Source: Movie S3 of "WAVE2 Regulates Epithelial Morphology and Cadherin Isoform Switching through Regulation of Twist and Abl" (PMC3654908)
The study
The authors use shRNA to knock down WAVE2, a regulator of the Arp2/3 complex and of branched actin in lamellipodia, in MCF10A human mammary epithelial cells. They test what this does to the 3D structures (acini) that the cells form when grown on Matrigel.

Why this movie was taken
It is part of the long-term live imaging of acini grown from single cells, to follow their form over time. This movie shows the second knockdown line, WAVE2-KD2; companion movies show control cells and the other knockdown line. Single panel, phase contrast, 10X objective, 37°C; no fluorescent marker, so grey levels do not report any protein. Stated timing: one image every 30 min, from day 4.5 to day 7 of culture. The file has only 80 frames, fewer than that interval and duration would give, so the exact time per frame is unsure. The scale bar is given only in a figure of the paper; its length is not known here.

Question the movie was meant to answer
How do the size and shape of a WAVE2-knockdown acinus behave over this period, and how does any change come about?

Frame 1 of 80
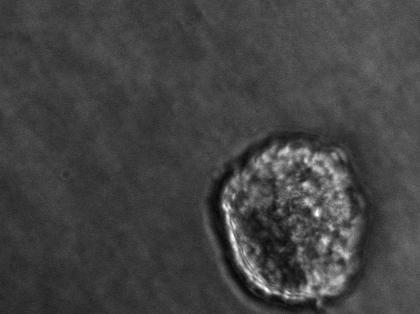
A single MCF10A mammary cell has divided, with its daughters staying together, to build this acinus, a multicellular ball resting on Matrigel. In normal MCF10A acini, cadherin junctions hold the cells to one another and integrins bind the outer layer to laminin-rich matrix. Over one to two weeks the outer cells polarise, proliferation slows, and inner cells die to open a lumen. Cortical actomyosin tension and adhesion tend to keep the ball round. WAVE2, acting downstream of Rac, switches on Arp2/3 to make the branched actin that pushes out lamellipodia and also supports cell-cell contacts. These cells carry shRNA against WAVE2, so the movie asks whether the acinus still controls its size and shape when that actin supply is reduced; some residual WAVE2 may remain.

At about day 4.5 the acinus is a compact, nearly round cluster. Its mostly smooth margin suggests the cells are cohesive, though soft focus could hide small bulges; slight corners show where peripheral cells probably bulge, and one tiny projection at the lower edge may be a protrusion or attached debris. The cells overlap too much in phase contrast to count, and the darker interior patch cannot be read as a lumen. No neighbouring acinus is in view, so early changes should come from this structure itself.

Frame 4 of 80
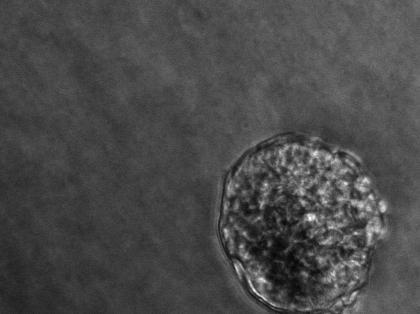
The outer cells of the acinus stay joined as one ball, but the surface on one flank is becoming less smooth. On the side facing right, small rounded bulges appear and persist, with a thin, arched cell edge above them, while the opposite side keeps a tight, continuous contour. Surface cells there are probably rounding up, shifting or pushing outward; division is possible, but no mitotic figure can be identified. Strongly reduced WAVE2 would not rule this out, since actomyosin contraction and other actin nucleators can also reshape cells.

The outline also broadens modestly, mostly toward the bulging flank. Three frame intervals are too short for proliferation alone to explain much of this, and sharper focus on the rim accounts for part of it. The interior pattern changes from frame to frame, consistent with cells moving or the whole acinus turning, as MCF10A acini are known to do, but no landmark can be followed securely enough to show rotation.

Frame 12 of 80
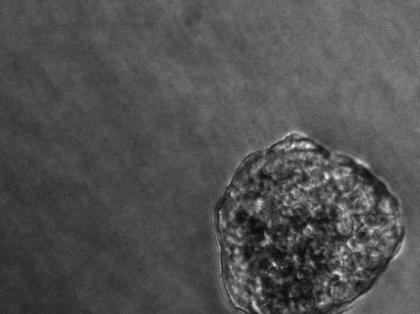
A cell at the top of the acinus bulged out, then flattened back against its neighbours without detaching. A rounded, roughly cell-sized knob appeared within one frame interval, shrank to a dome, and is now a low, wide cap whose thin edge tapers onto the surface. Apoptotic shedding therefore looks unlikely. The cell may have been squeezed out by crowding, or rounded for division, though it stayed domed longer than a typical mitosis and no daughters are visible. Its flattening suggests that adhesion was kept and the cell respread, possibly using residual WAVE2 or other actin regulators.

More slowly, the opposite process reshaped the right flank: its small bulges merged into a broad, persistent corner. The acinus is now wider by roughly a tenth and clearly angular, with a notch between cap and flank. Cell rearrangement probably drives most of this; growth may add to it, but volume cannot be judged because the lower edge leaves view.

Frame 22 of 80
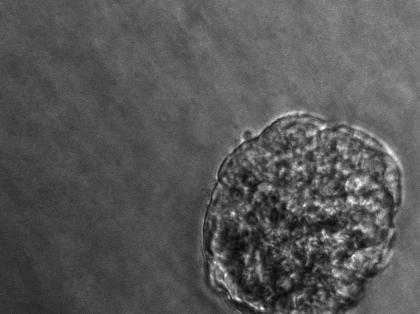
The acinus grows while its outer cells keep rearranging, so it loses one set of lobes and forms another without coming apart. The cap first spreads into the neighbouring surface, and the top becomes one smooth arc by mid-interval. The right corner I called persistent also rounds off, so it was a passing cell arrangement. An indentation then opens low on the right flank, with a thin-edged lobe below it, and finally a new dome with its own notch rises at the top. The early notch seems to slide down the right flank before this, which could mean surface cells crawling or the whole acinus turning, but no single cell can be followed. Crowding and changing cortical tension probably drive the bulging.

The top margin advances outward, the left edge follows, and width rises by almost a tenth, so the visible area gains about a quarter. The base stays out of view, but the acinus is no narrower where it leaves the field, as upward drift alone would make it; enlargement therefore explains most of the change, probably by proliferation with some flattening. A tiny round body at the upper left surface, much smaller than a cell, may be a bleb, a fragment or debris.

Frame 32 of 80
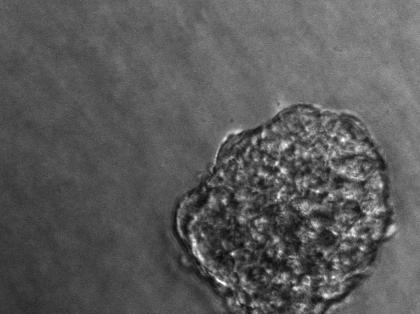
The acinus changes from a lumpy ball into a clearly lobed body as its left flank splits into two outward-bulging groups of cells. A shallow notch already present there stays nearly in place, then deepens quickly into a cleft between frames 27 and 29. The cells below it push outward as a broad lobe, and by now a smaller, thin-edged dome stands above it. The cleft is probably a site where cortical tension pulls inward or where neighbouring groups adhere less tightly; local crowding or division could add to the bulging.

Meanwhile, the top dome and its notch merge into a smoother crown, and the right margin draws inward as the left advances. Width therefore increases only modestly, suggesting redistribution or drift more than growth. A small bright projection now sits on the right flank, too indistinct to identify. The tiny surface body is gone by frame 24, so it was a transient bleb or loose material. Control acini in the companion movie also raise and lose thin-edged caps and notches over a similar period, so lobing at this stage cannot by itself be put down to WAVE2 loss.

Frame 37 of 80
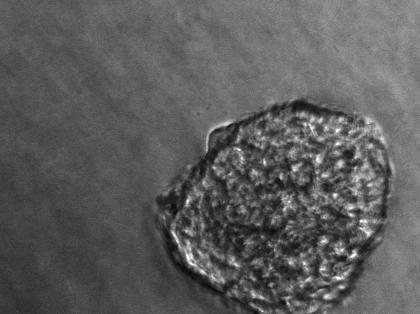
The surface cells close the cleft on the left flank within about two frame intervals, so the two lobes there were a passing arrangement, not the start of a lasting split as my last note implied. The upper dome flattens as the cells below pull into a pointed corner, leaving one nearly straight flank by frame 35. Cell-cell adhesion and cortical tension probably drew the groups together, helped by neighbours moving into the gap. A thin-edged dome then rises in frames 36 and 37 near the earlier site, with a shallow new indentation beneath it; it may be the same cell or another one.

The pointed corner advances outward, mostly early on, while the right margin holds, so the acinus is now about a tenth wider and more asymmetric. Local outward movement or spreading fits this better than uniform growth, although proliferation may contribute. The interior texture changes too much between frames to track cells or confirm rotation. The right-flank projection is gone by frame 33.

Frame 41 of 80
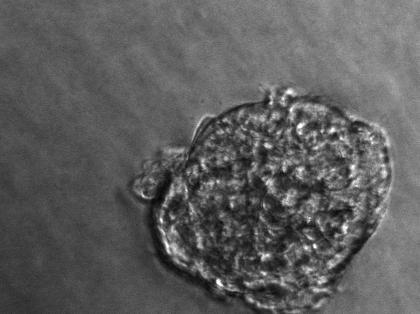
The acinus now appears to be expelling material from its surface, where earlier bulges simply flattened back. The pointed corner on the left flank becomes a rounded knob, stands out further on a narrowing base, and by frame 40 is a roughly cell-sized, thin-edged sphere beside the flank. One frame later it is an irregular cluster of small rounded bodies, still connected or lying against the surface. This sequence suggests a cell being extruded, swelling and blebbing as it dies; mitotic rounding or a cell trying to respread is less likely, and without a death marker none is proven. The corner I read as local spreading was therefore probably, at least in part, the start of this.

Beneath it, the straight flank fills out into a convex curve, so neighbouring cells probably remain joined and close over the site. The thin-edged dome flattens, a new lobe with a notch forms on the opposite shoulder, and by frame 41 ragged bright material protrudes at the top, possibly a second blebbing cell. The main body hardly widens.

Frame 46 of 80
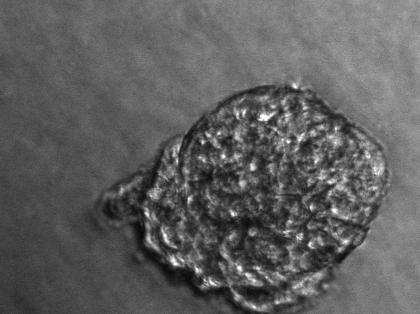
The material pushed out on the left flank stays attached and becomes a finger-like extension of the acinus, so my last note leaned too far toward a dying, extruded cell. The cluster resolves into two rounded, roughly cell-sized bodies by frame 43. By frame 45 they lie broadly against the flank, and one frame later a blunt, elongated process extends outward from it. Living cells that remain adherent and partly respread would fit this; residual WAVE2, other actin nucleators or contractility could drive it. Dying material dragged along by moving neighbours remains possible.

Beside the process, a bumpy outer layer now overlaps the smooth arc of the main body, suggesting that surface cells are loosely arranged there or sit in a different plane. The opposite shoulder lobe flattens, and the ragged material at the top is nearly gone by frame 43, with only a tiny tuft later. The main body widens only slightly, so local outward displacement of cells explains the new asymmetry better than overall growth.

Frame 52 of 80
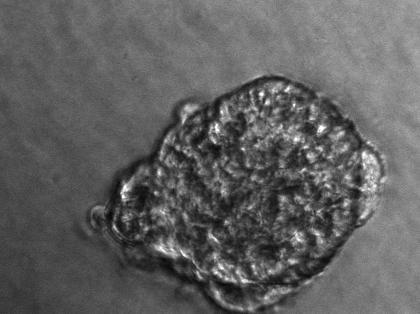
The acinus draws its finger-like extension back and rebuilds it as a broad lobe continuous with the left flank. The process shortens into a rounded body by frame 47, flattens to a cap, turns ragged at frame 49, then rounds into a knob whose base widens until the flank tapers into it. Repeated shape changes with retained attachment favour living, adherent cells being pulled back in, probably by contractility and cell-cell adhesion, over dying debris. A small round body at its tip from frame 51, much smaller than the lobe, could be a bleb or shed fragment, so some cell damage remains possible.

On the opposite flank, the corner becomes a thin-edged cap set off by notches by frame 52, perhaps a surface cell or group squeezed outward. The top becomes more pointed, and a small bump appears on the upper left shoulder in the last frame. Overall span barely changes, so surface rearrangement, more than growth, again explains the lobed shape.

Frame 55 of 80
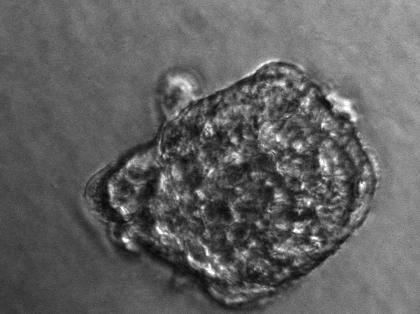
The acinus is pushing a rounded body out of its upper left shoulder while its other surface lobes are rebuilt. The small bump of the last note enlarges in steps and by frame 54 is a roughly cell-sized ball, still touching the surface by a narrow base, as the contour beneath it stays closed. Its soft edge puts it partly in another focal plane. A cell squeezed out by crowding or being extruded fits this. Mitotic rounding is less likely as no daughters appear, and viability cannot be judged.

The left lobe tapers toward its small tip body at frame 53, then broadens into a thin-edged cap reaching about as far out. The tip body is no longer separate; it may have been reabsorbed, covered or displaced to the small irregular bodies now beneath the lobe. The opposite cap flattens into the flank by frame 54, so adhesion probably drew it back in. Ragged bright material appears above it only at frame 55, perhaps blebbing or debris. Total span hardly changes, again favouring rearrangement over growth.

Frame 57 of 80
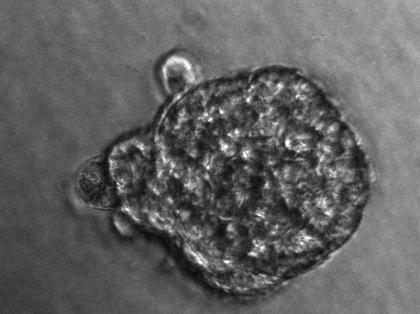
The main body of the acinus rounds up while cells at its left end bulge farther out, so its outline becomes a compact ball with protruding cells. The thin-edged cap on the left lobe persists at frame 56, then by frame 57 becomes a rounded, roughly cell-sized body with granular contents, set off from the lobe but still broadly in contact. It is probably a surface cell squeezed outward with weakened neighbour contact. Its granularity and swollen look could mean a dying cell, but earlier bodies here were drawn back in, so its fate is open. A smaller body beneath may be a bleb or fragment.

The upper-left ball stays attached without being reabsorbed or releasing daughters, which further weakens mitotic rounding. Meanwhile the pointed top flattens into an arc, mostly between frames 56 and 57, and the opposite flank smooths as its ragged material dwindles. The body becomes slightly shorter at similar total width, consistent with cortical tension and cell repacking, not growth.

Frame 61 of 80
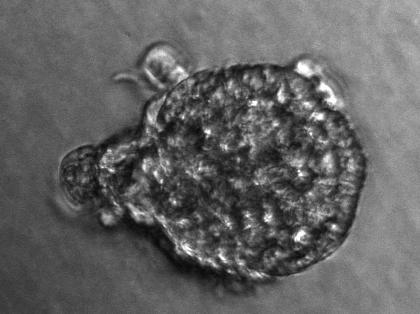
The acinus keeps its cells cohesive while its left end draws out into a chain of bulging cells. The terminal granular body enlarges from frame 57 to 60 and joins the lobe behind it across a broader face, reaching farther from the main body. Its intact, smooth edge and growing contact weaken my suggestion that it was dying; a living cell spreading against its neighbour, or more cells being squeezed out behind it, fits better, though swelling remains possible.

The upper-left ball is still tethered and looks larger, and a thin curved process appears beside it only at frame 61. This could be a cell protrusion, a retraction fibre or a strand of debris. On the opposite shoulder, bright ragged material builds up mostly from frame 60 under a faint outer edge, probably blebbing or loosening surface cells. A lobe with notches on the right flank at frame 60 is smoothed within one frame, so contacts there hold. The main body shortens slightly as total span grows a few percent, again favouring redistribution over growth.

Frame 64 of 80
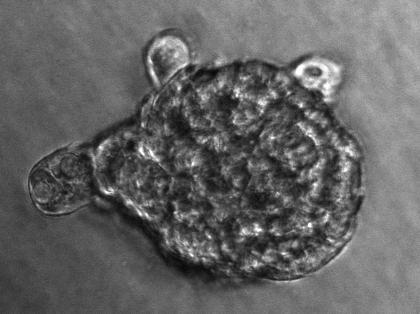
The acinus pushes its left end farther out as a blunt, smooth-walled bud that now appears to be multicellular. The single granular body shows a rounded compartment at frame 62; by frame 63 it lengthens, with several rounded profiles packed inside, and by frame 64 at least two are clear. These are probably cells, which would favour living, cohesive cells moving out together, or a division not caught here; large nuclei or vacuoles remain possible. The lobe behind forms a tapering shoulder, yet a waist still separates it from the bud, so cells there may be squeezed out by contraction of the main body or be migrating with reduced WAVE2.

The upper-left ball stretches into a tall dome, still attached, while its thin process is gone by frame 62, so that was transient. On the opposite shoulder, the ragged material gathers into a bright, ring-like body by frame 63, probably a rounded or dying cell. Total span grows by nearly a tenth, almost entirely through the bud; the main body changes little.

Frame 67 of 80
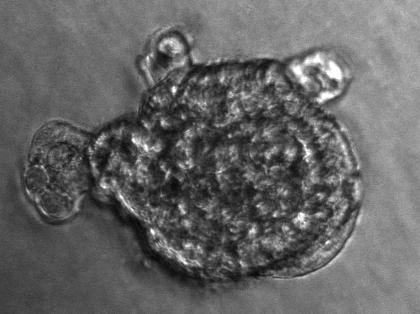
The acinus keeps its terminal bud attached while the bud widens across its axis into a broad, thin-edged cap, so the projection grows without total span changing much. Two rounded profiles stay visible through frame 65, small round blebs crowd the tip at frame 66, and by frame 67 these are gone, leaving a smooth edge around three profiles. Blebs that retract suggest a living, contractile cortex whose actin is repaired, perhaps with cells spreading or more being squeezed past the persistent waist. The third profile could be a division or one previously hidden, and nuclei or vacuoles still cannot be excluded.

The upper-left dome narrows at frame 66, then abruptly becomes a small ring-like body on a ragged base, probably a cell shrinking or fragmenting. The opposite ring-like body instead enlarges into an irregular, cell-sized mass, which may be a dying cell swelling or several rounded cells. The main body's top flattens and a translucent rim broadens along its lower right flank, probably a surface layer shifting outward; overall growth remains undemonstrated.

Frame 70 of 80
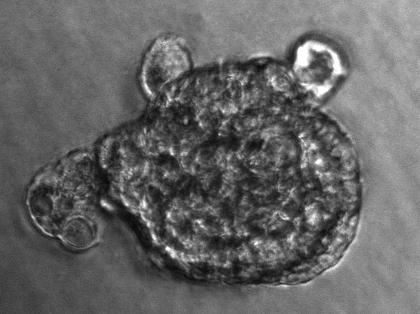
The cells of the terminal bud rearrange so that it bends toward its lower side while staying attached. Its upper part separates as a small lobe by frame 68, shrinks to a thin remnant at frame 69 and is gone by frame 70. Meanwhile the lowest of its rounded profiles moves to the margin and bulges out as a rounded, possibly cell-sized body. Retraction on one side with bulging on the other suggests contractile cells shifting within the bud. The upper waist smooths into the shoulder, probably through closer contact there, although a notch remains below.

The upper-left body refills from its ring-like form into a smooth, attached dome, so my reading of a shrinking or fragmenting cell now looks less likely; a cell that blebbed and recovered fits better. The opposite mass rounds into a compact, strongly refractile body and stands farther out, which could be a dying cell, though mitotic rounding cannot be excluded. In the main body, the lower-right rim sharpens into a pale, finely striated layer outside a dark inner line, so surface cells there are probably lining up side by side. Total span barely changes, so little growth is seen here.

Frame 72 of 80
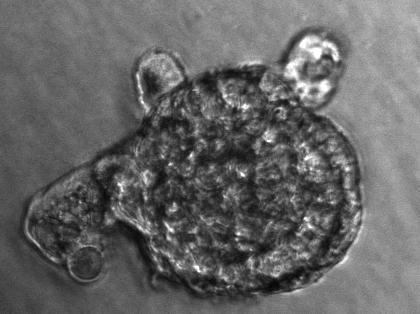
The acinus anchors its terminal bud more firmly as the cells at its upper base close the remaining waist. By frame 72 one smooth, nearly straight edge runs from shoulder to bud tip, while the lower notch stays open. Neighbours probably spread or were pulled taut across the junction by adhesion and contractility; the bud reaches hardly farther out, so this is reshaping rather than elongation.

The rounded body at the bud's lower tip moves outward in both steps and becomes a smooth sphere on a narrow contact. Its even, sparsely granular interior makes a large bleb or a swollen cell plausible, so calling it a cell remains uncertain.

The opposite refractile body lengthens, with several bright and dark compartments by frame 72. This weakens mitotic rounding and favours a blebbing, vacuolating or fragmenting cell, although no clean daughters or death marker settle it. The upper-left dome shortens but stays attached. The main body becomes rounder and sits slightly lower, consistent with repacking or drift, with little evidence of growth.

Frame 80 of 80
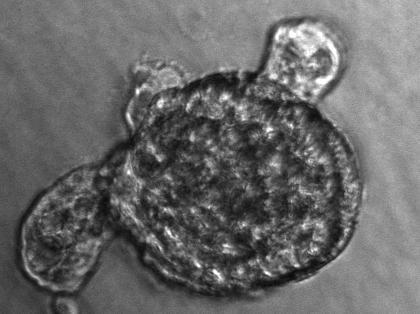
The acinus ends the movie as a compact, cohesive ball with three attached outgrowths, still reshaping mainly by bulging and retraction rather than measurable growth. The terminal bud draws the sphere at its tip back in: by frame 74 a rounded profile of the same size lies inside its smooth edge, so the sphere was probably not shed. The firmer anchoring in my last note was temporary, as the upper waist reopens by frame 75. The bud then lengthens downward into a capsule with several rounded profiles, and a smaller body at its tip from frame 78 may be a new bleb.

Along the right flank, the striated layer spans most of the margin at frame 75, as if outer cells were ordering locally; control acini develop radial striations around much of the ball. The interior pattern also holds better between frames, suggesting slower rearrangement. The opposite refractile body gains a broad base by frame 77 and shows two smooth, rounded compartments before becoming a wider bulge. This weakens my fragmenting-cell reading, though vacuolated or dying cells remain possible. The upper-left dome flattens and turns ragged by frame 79, suggesting blebbing or damage. No lumen can be identified. The two control acini in the companion movie grow no such outgrowths.

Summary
MCF10A acini usually stay round because cadherin junctions, cortical actomyosin and matrix adhesion balance crowding. Here, cells with reduced WAVE2 stayed cohesive, but the acinus enlarged and lost its round form. Starting near day 4.5, it was a compact ball (frame 1). By frame 32 (about 16 h at 30 min per frame, or 23 h if 80 frames span the 60 h), it was roughly half as large again in projected area and lobed, although early domes and clefts were reversible. From frame 40 (about 20 or 30 h), cells on the left flank bulged out, and the projection was partly drawn back by frame 52. It re-formed as a terminal bud by frame 64 (about 32 or 48 h) and persisted to frame 80 (about 40 or 59 h), with two smaller outgrowths. The main body's projected area nearly doubled, mostly before frame 41, with a clear gain between frames 12 and 22. Proliferation probably contributed, as could flattening; no division was identified.

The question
This movie answers most of the descriptive part. The acinus enlarges and loses its round shape (frames 1, 32, 64, 80), through surface cells or groups bulging, retracting and re-forming (frames 12, 27–37, 45–52), after which some projections persist (frames 64–80). Growth slows after about frame 41, and later asymmetry comes mainly from outgrowths. In the control movie, two acini also raise transient caps and notches at first, but then stay smooth, enlarge much less and settle from about frame 50. The other knockdown acinus more than doubles and splits into broad lobes. Early surface bulging is therefore not specific to WAVE2 loss; continued growth and lasting lobes or buds are what set both knockdown lines apart. With one or two acini per condition, this supports a WAVE2 effect without proving it. What drives the bulging (crowding, contractility, migration or division) is not shown, because cells cannot be tracked and depth is not measured.

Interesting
First, blebs at the bud tip disappear within a frame (66–67), and the upper-left body shrinks and refills (67–70). In single MCF10A cells, Arp2/3 inhibition increases blebs and large pseudopods that extend over about 30 min and retract, and the pseudopods do not need myosin II (PMC4072770). Similar unstable protrusions could act here. Confidence is moderate for the reversals, low for the mechanism; image LifeAct and myosin every minute, with and without blebbistatin.

Second, the bud stays behind a waist, and one rounded profile moves out as a sphere and is drawn back (67–74). This could be collective outgrowth through a weak spot in the basement membrane; the profiles could also be cells inside cells (entosis, typically triggered by matrix detachment, PMC5505699), or vacuoles. I am fairly sure of the persistent bud, unsure of its contents; use nuclear and membrane reporters, with laminin and E-cadherin staining.

Third, control cells stop rearranging and form radial striations, whereas here the interior keeps changing and only the right flank gains a striated outer layer (about frames 63–80). Reduced branched actin may delay polarisation and arrest. Confidence is moderate, since a larger, thicker acinus also looks less steady in phase contrast; track labelled nuclei with Ki-67 and polarity markers.

